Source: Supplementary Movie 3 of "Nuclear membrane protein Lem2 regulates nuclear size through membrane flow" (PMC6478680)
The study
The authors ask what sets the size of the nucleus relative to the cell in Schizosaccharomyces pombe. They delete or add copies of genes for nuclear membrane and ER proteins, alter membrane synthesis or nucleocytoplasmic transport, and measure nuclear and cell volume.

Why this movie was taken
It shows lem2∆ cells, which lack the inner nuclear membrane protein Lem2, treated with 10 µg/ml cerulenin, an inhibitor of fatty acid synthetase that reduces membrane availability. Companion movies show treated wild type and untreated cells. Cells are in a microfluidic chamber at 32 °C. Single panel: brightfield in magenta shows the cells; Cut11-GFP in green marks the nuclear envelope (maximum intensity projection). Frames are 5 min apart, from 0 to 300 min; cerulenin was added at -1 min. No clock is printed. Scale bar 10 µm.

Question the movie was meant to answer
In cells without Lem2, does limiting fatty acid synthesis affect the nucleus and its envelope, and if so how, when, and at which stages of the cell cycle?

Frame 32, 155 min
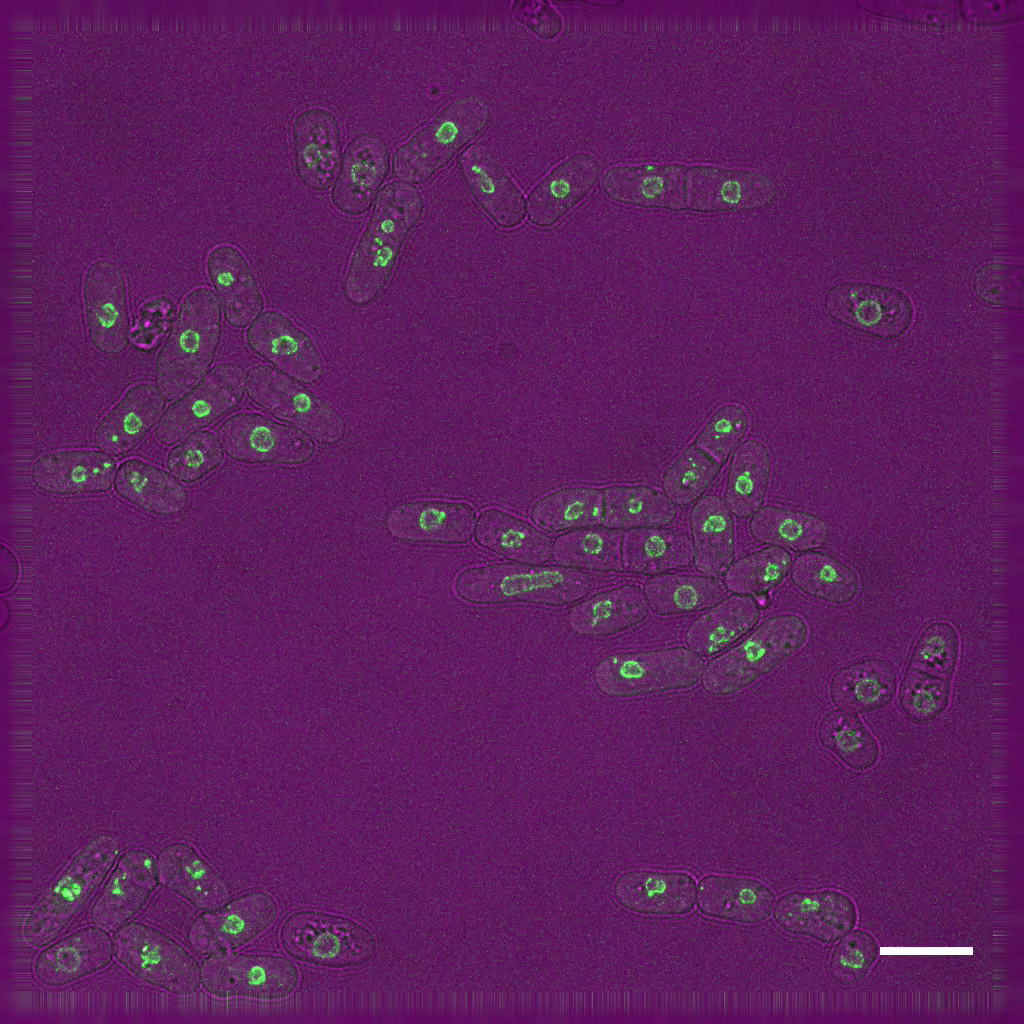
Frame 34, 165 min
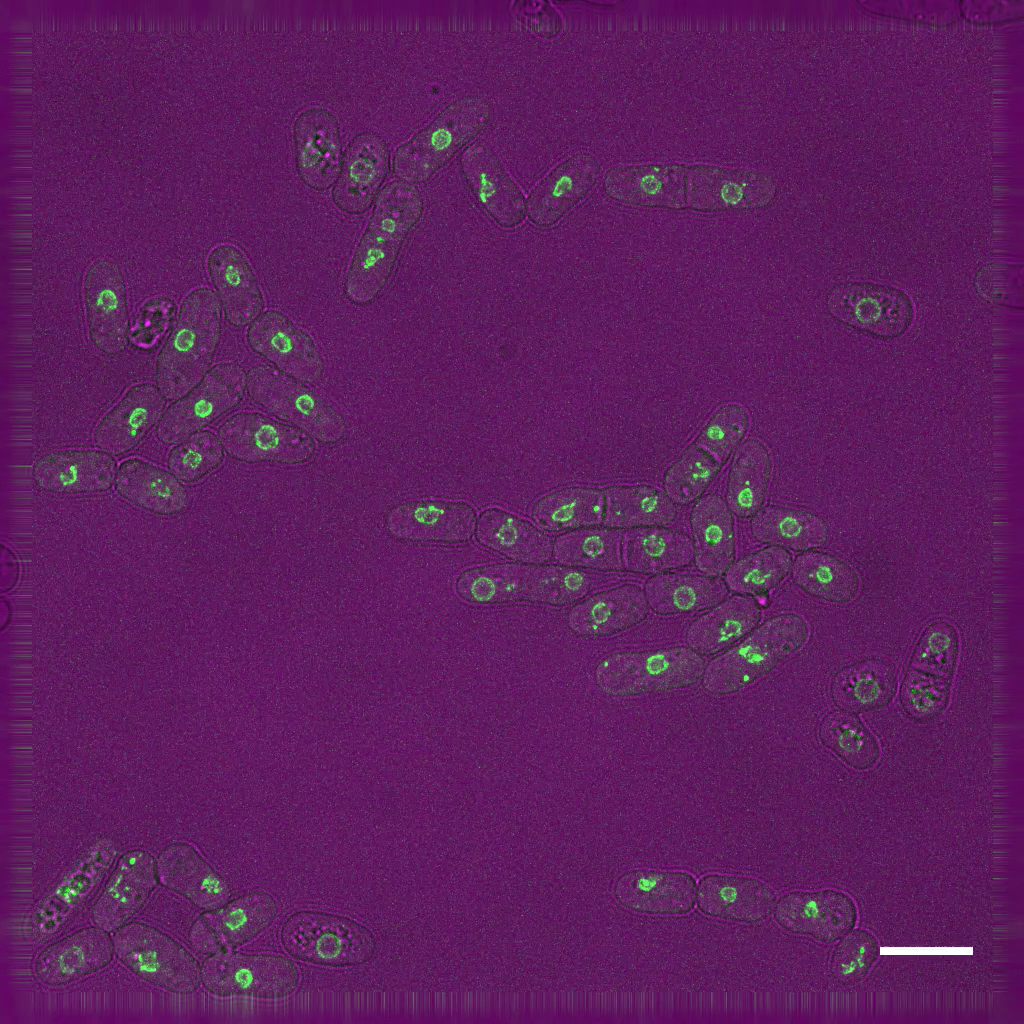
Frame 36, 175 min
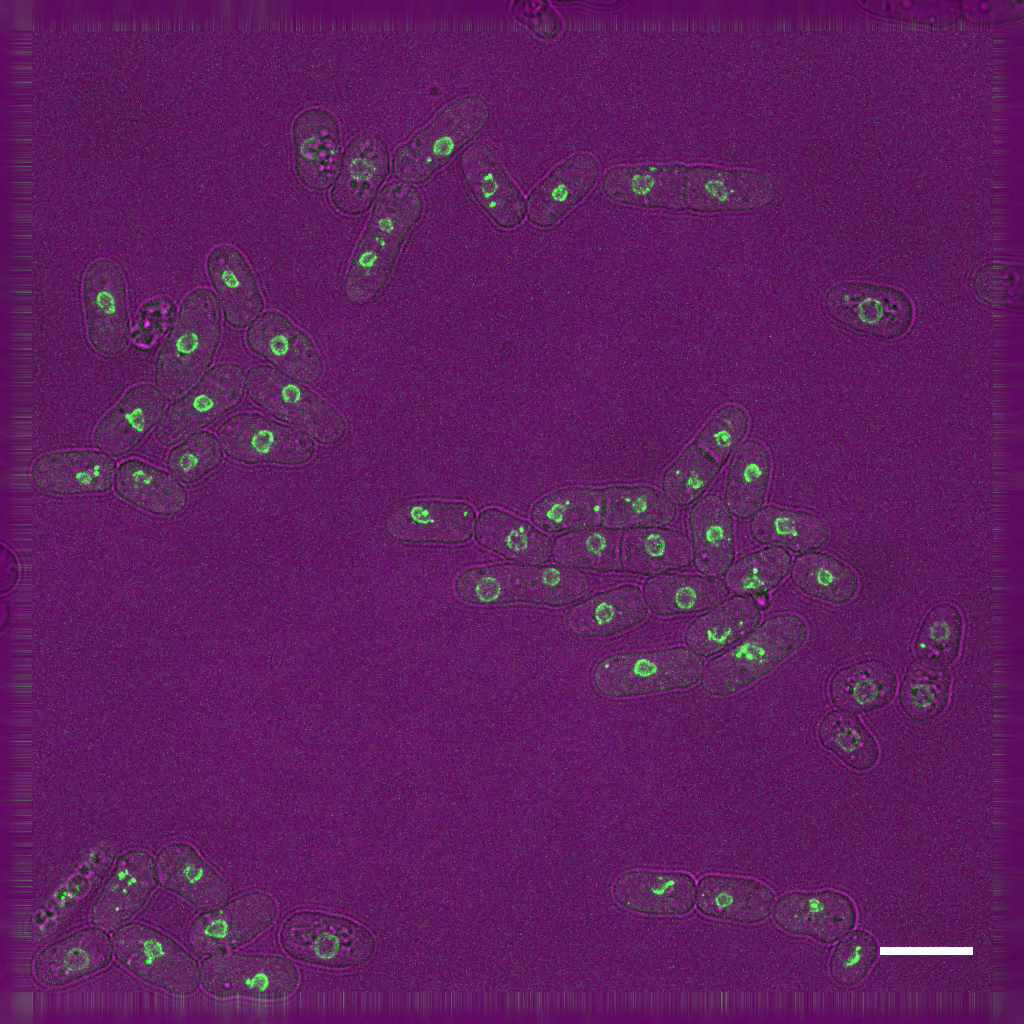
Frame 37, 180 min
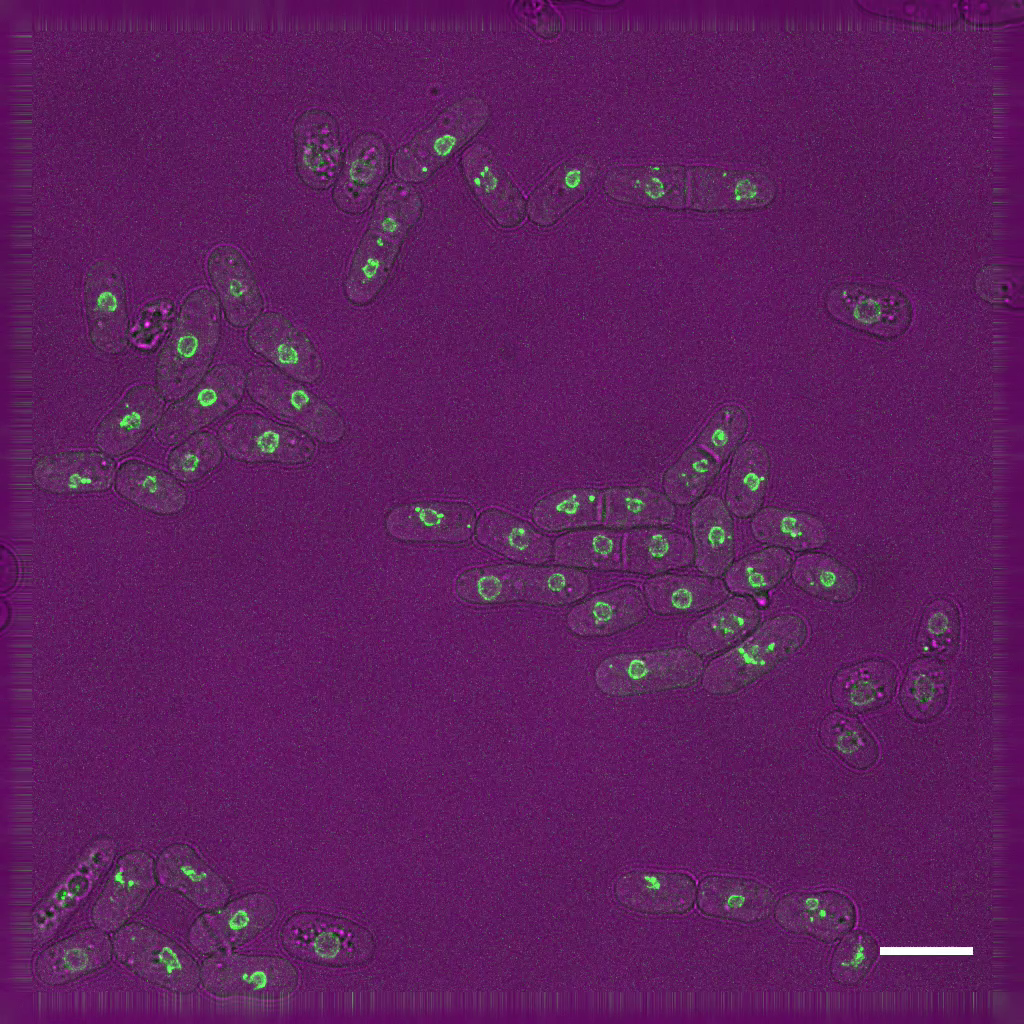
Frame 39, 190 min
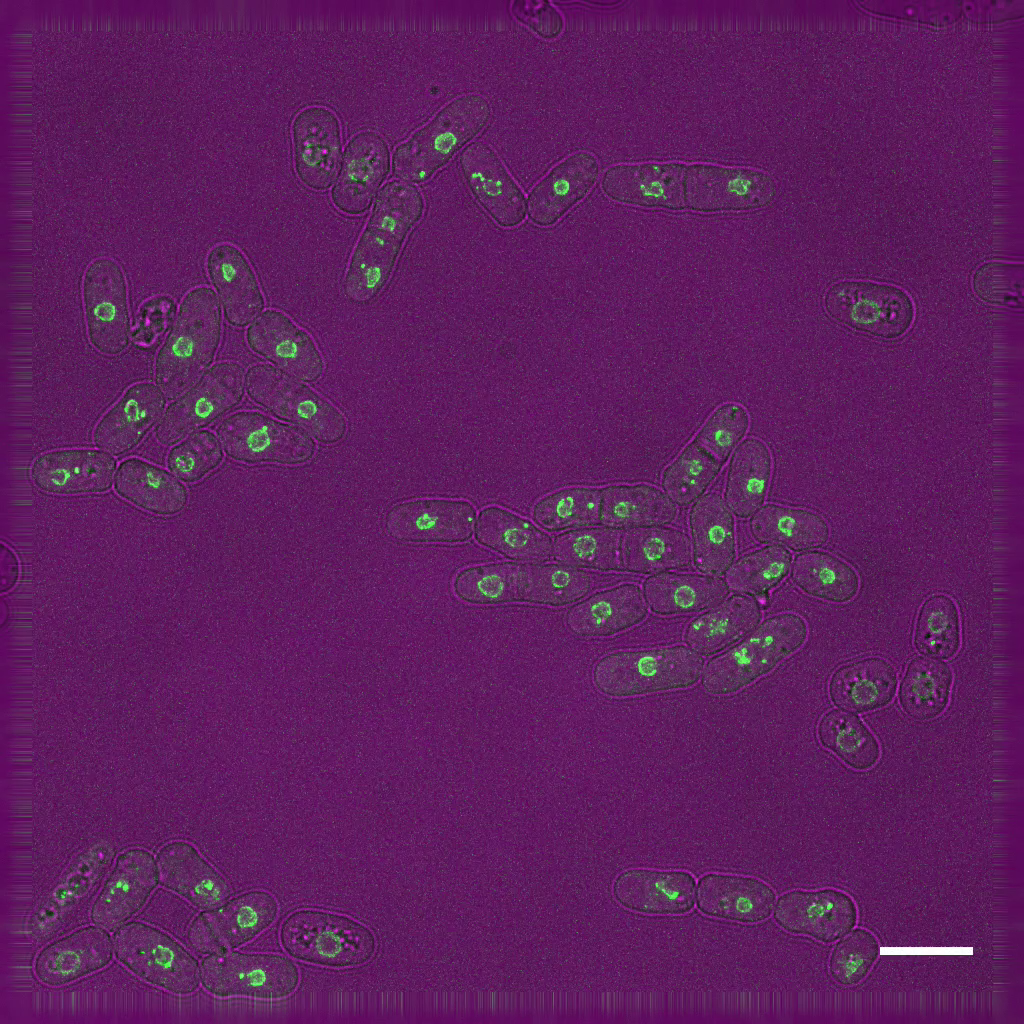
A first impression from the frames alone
An off-centre nuclear split leaves similar-sized sister cells with very different nuclei, and the mismatch is not corrected in over two hours. Seen: a smooth 3.4 µm nucleus becomes a tube at 155 min and by 160 min gives round daughters of about 3.0 and 2.1 µm, together nearly the mother's volume. The cell septates, hinges apart around 200 min, and the nuclei remain mismatched at 300 min, although the two cells do not look nearly threefold different in size. Established: fission yeast normally holds nuclear volume as a roughly constant fraction of cell volume, and inhibiting fatty acid synthase can give large and small daughters. Inference: size correction has stalled, because correction needs growth, new membrane or Lem2-dependent exchange with the ER, or because the small nucleus received less chromatin.

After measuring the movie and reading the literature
Mismatched sister nuclei stay mismatched under cerulenin
In one fission yeast cell without Lem2, with fatty acid synthesis blocked, the nucleus split into a large and a small half, and the two equal-sized sister cells stayed mismatched for over two hours; unequal pairs in drug-treated cells that still have Lem2 also never evened out, although some narrowed.

Why nuclei stay mismatched here could not be tested: there is no chromatin marker, no drug washout, no 3D data, and no unequal untreated pair that lasted long enough to show correction by the same measurement. What follows is what was seen.

Fission yeast normally splits its nucleus equally, and a daughter with the wrong nuclear size corrects it generally within one cycle (PMC6899009). In one lem2∆ cell in cerulenin a smooth nucleus became a tube at 155 min and two round nuclei at 160 min. They measured 2.79 and 2.08 µm, a 2.4-fold volume difference, and 2.52 and 1.77 µm at 255-300 min, 2.9-fold. The sister cells were equal, 76 and 77 µm³, and did not grow. The observation is confirmed with one change: the division was central in the cell, and the partition of the nucleus was unequal.

Cerulenin, not loss of Lem2, goes with the unequal split. It occurred in 10 of 18 measured divisions in treated wild type, 2 of 7 in treated lem2∆, 0 of 37 in untreated wild type and 1 of 23 in untreated lem2∆ (corrected by).

Nine unequal pairs could be followed, seven in wild type and two in lem2∆. None became equal. Five held or widened. Four narrowed, two of them clearly: one wild-type pair went from 3.3 to 1.8-fold as its small nucleus grew. So correction is incomplete rather than absent, and because pairs with Lem2 stay unequal too, a strict need for Lem2-dependent exchange is contradicted. Cell volumes were traced only for the focal pair.

Growth arrest is a fair guess: the focal cells do not grow, mean cell volume flattens in Fig. 2c, and a passive model ties correction to growth (PMC9410708). Against it, in a wild-type twin picked by eye the sister with the large nucleus elongated while the other did not. Unequal chromosome inheritance remains an open rival: an inhibitor of the same enzyme gave mis-segregation and large-and-small daughters (PMC4813296).

The source paper says cerulenin causes aberrant mitoses and a small fall in the wild-type ratio, and a few very low ratios appear in Supplementary Fig. 9b. Figs 2 and 3 and Supplementary Figs 3, 4, 8 and 9, all viewed, do not follow sister pairs. The unequal split is therefore known. What is left is a small, predictable addition: correction is poor afterwards.

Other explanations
1. The small nucleus lacks chromosomes and its cell cannot grow it. For: a fatty acid synthase inhibitor causes mis-segregation and large-and-small daughters; some sister cells fragment their nucleus or die (events 11, 19, 25, 27). Against: in 25 and 27 the small nucleus did grow for a time; DNA amount does not set the ratio (abstract). Untested; contributes materially, 45% (overlaps the best explanation).
2. Correction needs Lem2-dependent exchange with the ER. Against: 7 of 7 followed treated wild-type pairs stayed unequal. A modest contribution cannot be excluded with 2 lem2∆ pairs. 7%.
3. Loss of Lem2 alone makes the split unequal. Against: 1 of 23 untreated lem2∆ divisions. 3%.
4. Projection, focus or segmentation artefact. Against: rings stable over 29 frames; three fits agree in direction. 2%.
5. Correction is working but slow. For: 4 of 9 treated pairs narrowed. Against: the focal gap widened; normal correction is generally within one cycle. 25% for the treated pairs as a group, 10% for the focal pair.

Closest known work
Nearest: PMC6899009 (Cantwell and Nurse 2019, opened): aberrant ratios in pom1∆ cells, and in wild-type cells usually after asymmetric nuclear division, correct generally within one cycle. Same lab and marker. Differs: growing cells, no cerulenin.
PMC4813296 (2016, opened): a fatty acid synthase inhibitor; 4 of the 12 cells that segregated normally were large-and-small-daughter-like. Differs: nuclei not followed afterwards in the passages read.
PMC9410708 (2022, opened): passive growth explains correction. Differs: cycloheximide, equal nuclei.
PMC6037054 (opened): nothing on sister sizes in the passages found.
Yam 2011 and Saitoh 1996: seen only as citations, not read.
Left as new: following sister nuclear size after an unequal split under cerulenin (9 pairs).

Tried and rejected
First ring fit jumped in several frames; replaced. The automatic division finder was swamped by blebs in the main movie (113 events), so its divisions were picked by eye and only 7 measured. Wild-type event 17 was a false pair beside the smeared frame edge and is removed; event 21 also lies near that edge, so its sizes are less certain. Three unequal wild-type pairs could not be followed: event 11 (cell died), 19 (small nucleus broke up), 46 (too near the end). Late values for event 27 were rejected because the large-nucleus cell was dying. Late values in a check for 11, 19 and 25 are superseded by a check. The untreated lem2∆ pair with ratio 1.97 could not be followed. My first claim, that correction fails outright, was narrowed because 4 of 9 pairs narrowed. Two searches found no paper following sister nuclear size under cerulenin.

